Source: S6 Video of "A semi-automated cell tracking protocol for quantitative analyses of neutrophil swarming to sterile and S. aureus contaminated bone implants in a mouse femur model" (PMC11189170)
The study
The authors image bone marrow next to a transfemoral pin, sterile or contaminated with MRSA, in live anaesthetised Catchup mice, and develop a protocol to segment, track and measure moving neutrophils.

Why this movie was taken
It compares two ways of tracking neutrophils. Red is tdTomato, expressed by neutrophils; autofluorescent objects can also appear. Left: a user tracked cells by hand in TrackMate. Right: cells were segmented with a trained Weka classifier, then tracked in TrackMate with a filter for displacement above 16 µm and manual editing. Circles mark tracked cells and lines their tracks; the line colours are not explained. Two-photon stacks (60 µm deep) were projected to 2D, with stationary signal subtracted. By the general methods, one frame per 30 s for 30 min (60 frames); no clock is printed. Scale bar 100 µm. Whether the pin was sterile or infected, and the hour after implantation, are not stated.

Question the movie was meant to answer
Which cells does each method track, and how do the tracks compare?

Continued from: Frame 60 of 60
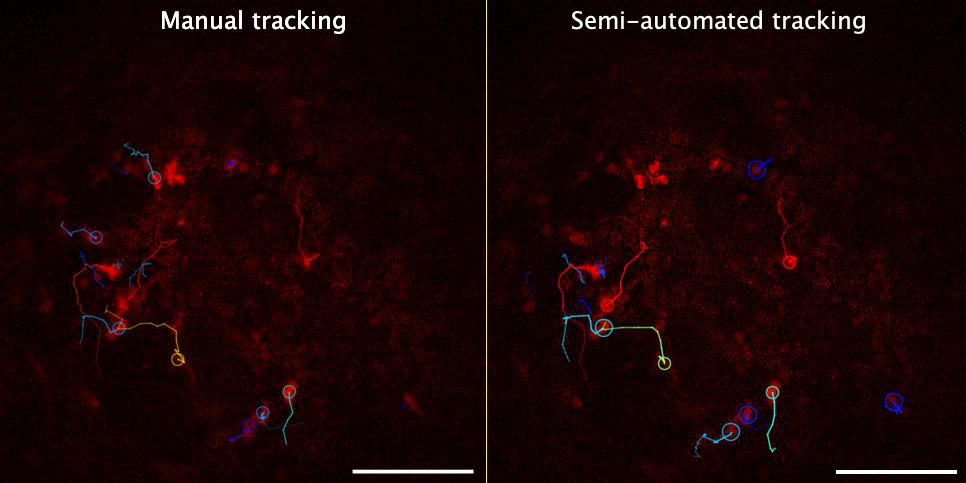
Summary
Neutrophils in the marrow beside the pin crawl by turns of running, resting and re-aiming. Actin-driven fronts and contractile rears, known from other work, probably power this. At 0 min the cells are scattered. By 4 min several crawl without a shared direction; one covers nearly 40 µm (about 9 µm/min). Around 11.5 min left-sided neighbours briefly align, but by 14 min they diverge. From 14 to 19 min the upper-right and left-hand cells make sustained runs. The left-hand cell rounds up and turns sharply near 18 min, extends its front before its body surges by 19.5 min, turns again by 21 min, rests for several minutes, and restarts by 27 min. A dim lower-left cell travels far up the left side from about 14 to 27 min. By 29.5 min a few left-sided cells lie close together or overlap. No swarm forms. The field and tracks match the paper's sterile-pin recording at 4 hours. The infected-pin recording shown beside that one starts with about 29 circled cells against six here, which fits a weaker sterile response, but two single recordings cannot establish it.

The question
The movie answers this partly. Both methods follow most bright, far-moving cells along similar paths: the central cell and former newcomer (frame 24), the upper-right, left-hand and lower-left cells (frames 40 and 51), and the zigzagging cell (frames 51 and 60). They differ mainly over dim, slow, reshaping or touching cells. The user alone keeps an upper cell and the lobed cluster (frame 24) and a cell reaching the bright cluster (frame 60). The classifier finds the lower-left cell earlier, giving a longer track (frame 40), but keeps one circle for an overlapping pair. Start and end times differ, and both probably make identity switches; the user's circle leaves the left-hand cell near frame 47 and returns by frame 48. Accuracy cannot be ranked without ground truth or track statistics.

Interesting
1. The left-hand neutrophil rounds up, pauses and leaves on a new heading (frames 37–43). This could mean its front is rebuilt on another side. I am moderately confident, since overlapping cells could mimic it. Imaging an F-actin reporter in 3D at 5–10 s intervals would test it.

2. A compact bright group gathers signal around frames 29–33, gains a third body within 30 s at frame 35, about 8 µm from where the newcomer was lost, and persists without evident growth. It could be a resting niche, an arrested small cluster the newcomer joined, or cells changing depth. Confidence is low. Unsubtracted 3D stacks, vessel and death markers, and LTB4-receptor blockade could separate these.

3. Most long tracks lie on the left, while few cells are tracked on the right. Motility may depend on local marrow structure or pin-derived cues, but depth, brightness and subtraction could bias this. Confidence is low. Mapping tracks against pin, vessels and bone across animals, with sterile and infected pins, would test it.

